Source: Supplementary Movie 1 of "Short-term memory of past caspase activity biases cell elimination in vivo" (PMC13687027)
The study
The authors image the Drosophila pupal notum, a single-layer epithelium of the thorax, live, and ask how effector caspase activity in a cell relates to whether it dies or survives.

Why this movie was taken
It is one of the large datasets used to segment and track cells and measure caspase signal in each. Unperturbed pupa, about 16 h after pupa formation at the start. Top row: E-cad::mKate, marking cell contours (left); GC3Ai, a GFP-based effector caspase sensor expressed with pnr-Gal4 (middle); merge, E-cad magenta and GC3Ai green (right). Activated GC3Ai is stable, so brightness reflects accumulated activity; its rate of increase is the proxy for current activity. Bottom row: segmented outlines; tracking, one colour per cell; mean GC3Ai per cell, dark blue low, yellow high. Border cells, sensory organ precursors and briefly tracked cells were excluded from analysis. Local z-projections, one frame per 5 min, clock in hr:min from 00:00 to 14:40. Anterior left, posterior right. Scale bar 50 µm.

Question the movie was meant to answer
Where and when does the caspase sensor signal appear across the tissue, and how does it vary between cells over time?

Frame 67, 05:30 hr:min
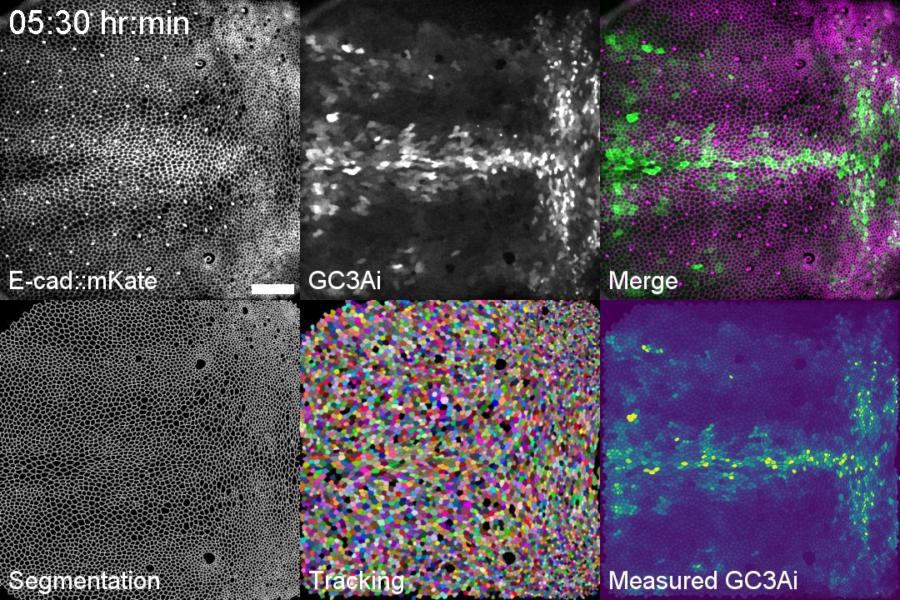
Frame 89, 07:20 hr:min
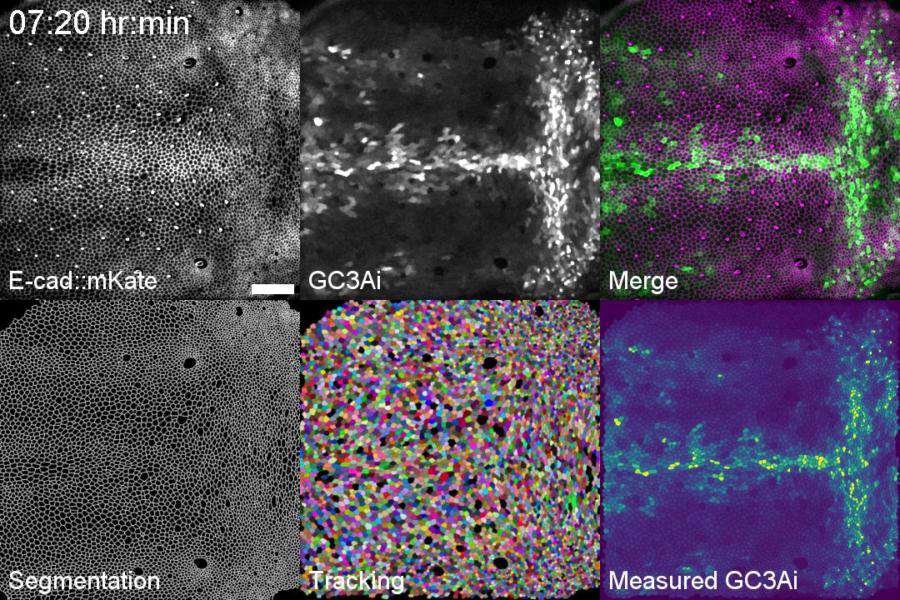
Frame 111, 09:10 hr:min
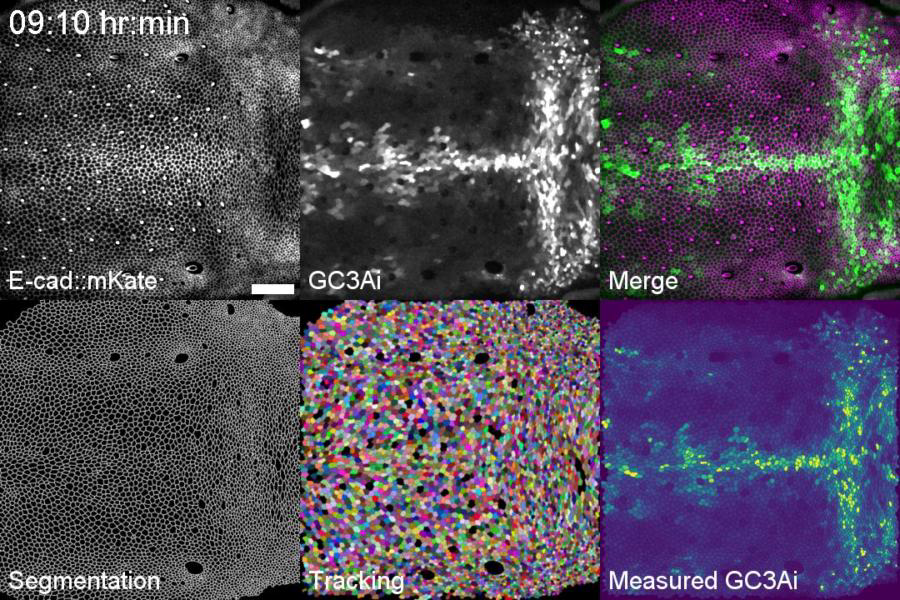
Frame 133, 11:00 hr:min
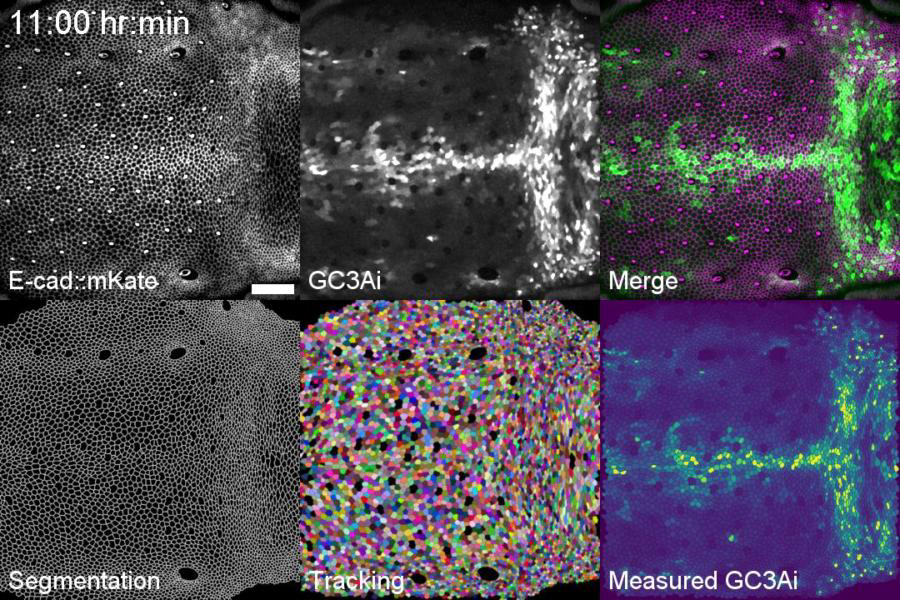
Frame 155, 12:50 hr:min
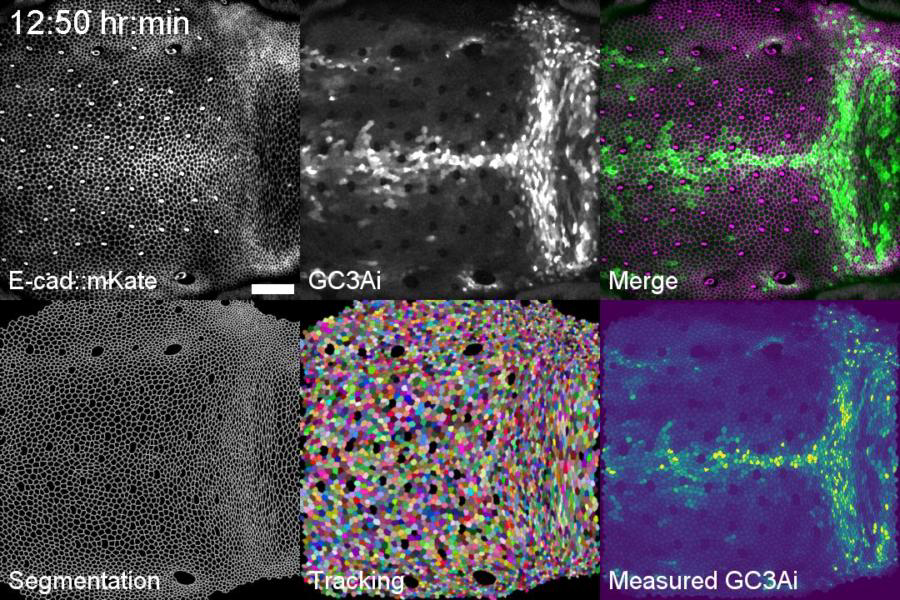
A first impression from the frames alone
A group of caspase-positive cells keeps its shape and identity for about nine hours. Seen: the arc stays recognisable from 05:30 to 14:40, drifts anteriorly with the sheet, and its GC3Ai edges follow closed cell outlines. Known: activated GC3Ai is stable, so this proves past activity. Inference: these cells survived effector caspase activation, either after a transient pulse or with continued low activity. They could be desensitised to later activation or serve a non-lethal function.

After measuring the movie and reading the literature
Caspase-marked cells stay alive for nine hours
In one developing fly thorax, 68 of 78 cells in a patch marked by activity of a cell-death enzyme could be followed as the same cells for nine hours, about the same share as unmarked cells nearby.

Limits first. This is one arc in one pupa. The tests that would tell a past pulse from continued low caspase activity (photobleaching) or show altered sensitivity (a second challenge) cannot be run on the movie, and there is no z-stack.

The question was whether a branching group of GC3Ai-positive cells beside the anterior midline is one lasting population. It largely is. Its branch, cross and lower blob are recognisable from 05:30 to 14:40. Using the movie's one-colour-per-cell panel, 68 of 78 positive arc cells reached the last frame, 56 still positive; with scrambled colours 30 of 390 arc seeds did. The result holds at other thresholds: 85/98, 54/62, 38/41. Traced backward, 69 of 74 positive arc cells were already positive at 05:30 and one was clearly negative. The group moved about 40 pixels anteriorly with little rearrangement.

Loss was 10/78 in the arc, 32/248 in unmarked cells of the region and 22/66 in the midline stripe. Unmarked cells inside the same boxes lost 2/26, which leans the other way but is too few. Only two of ten lost arc cells shrank clearly before vanishing, so these are not death rates. My stricter tracker retained fewer marked than unmarked cells.

The traces do not support one shared pulse. The upper branch rose over about four hours and declined slowly, and 23 of 68 arc cells fell more than 25%, but 12 rose more than 25% and 15 fell then rose again. Early activation stored in a long-lived sensor is the simplest account for most cells; continued low activity remains open, since survivor examples in Supp. Fig. 2E halve within two hours, which the Methods would assign to adaptive projection.

Survival after caspase activation is therefore supported. Desensitisation is not: the authors' challenge increased death over fourfold after 30-60 min, about 25% after 3 h, with no clear difference beyond 5 h, and higher GC3Ai predicted more death. A non-lethal function is untested.

No other opened movie repeats the arc. hid RNAi lacks it, consistent with dependence on hid, though one bright cell there persisted; two movies are too short.

The paper already says many living cells have high GC3Ai and survive, but plots survivors for two hours only; its nine-hour matrix covers dying cells. CasExpress reported widespread developmental survival. What is left is a count for a known phenomenon.

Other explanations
1. Continued low activity offset by sensor loss, about 30% for much of the arc. For: the steepest decile of falls has 2 h half-times near 2.6-2.8 h; survivor cells in Supp. Fig. 2E drop from about 95 to 50 in 2 h. Against: Methods attribute falling signal to adaptive z-projection and zero it. Unresolved.
2. Continual replacement, <5%: 69/74 positive at both ends, 1/74 clearly new.
3. Signal beneath negative cells, about 5%: signal stays with tracked identities (rho 0.88) and SOP holes stay dark; no 3D test possible.
4. Patchy sensor expression, <5%: hid RNAi with the same driver removes most of the pattern; the authors find no correlation between another UAS reporter and caspase activity at extrusion (22 cells).
5. Desensitisation or protection, about 5-10%: loss 10/78 is not lower than 32/248 or 2/26 in negatives. The paper's challenge finds sensitisation up to about 3 h and no difference beyond 5 h, and more death with higher GC3Ai. Not tested on the arc.
6. Non-lethal function: untested.

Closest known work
Nearest, opened in part: PMC13687027 (source). Same movie; reports survivors with high GC3Ai. What is left as new is only the count: one patch followed for 9 h, 68/78 retained, few newcomers. It finds sensitisation, opposite to the reader's desensitisation idea.
PMC4865370 CasExpress (opened in part): widespread patterned survival of caspase-3 activation in fly development, lineage-type reporter; no notum passage found with my search words.
PMC9942801 (opened in part): HeLa cells survive direct executioner-caspase activation, followed with GC3AI; culture, not tissue.
PMC9233712 (opened in part): notum GC3Ai in extruding cells.
Abstracts only: PMC4355673 CaspaseTracker, PMC7664998 (fly survivors), PMC10313691 (anastatic colorectal cancer cells gain chemoresistance).

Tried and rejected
Tracker 1 rejected: scrambled colours survived 30%. Tracker 2 too strict: 322/1030 real, 8/1030 scrambled, and there positive cells were retained less than negatives (e.g. 18-42% vs 53%). Tracker 3 used. Replacement and display drift tested and rejected. Equal loss is weak evidence: lost cells mix death, division and tracking failure, and were not verified one by one. Sensor lifetime could not be separated from z-projection effects.

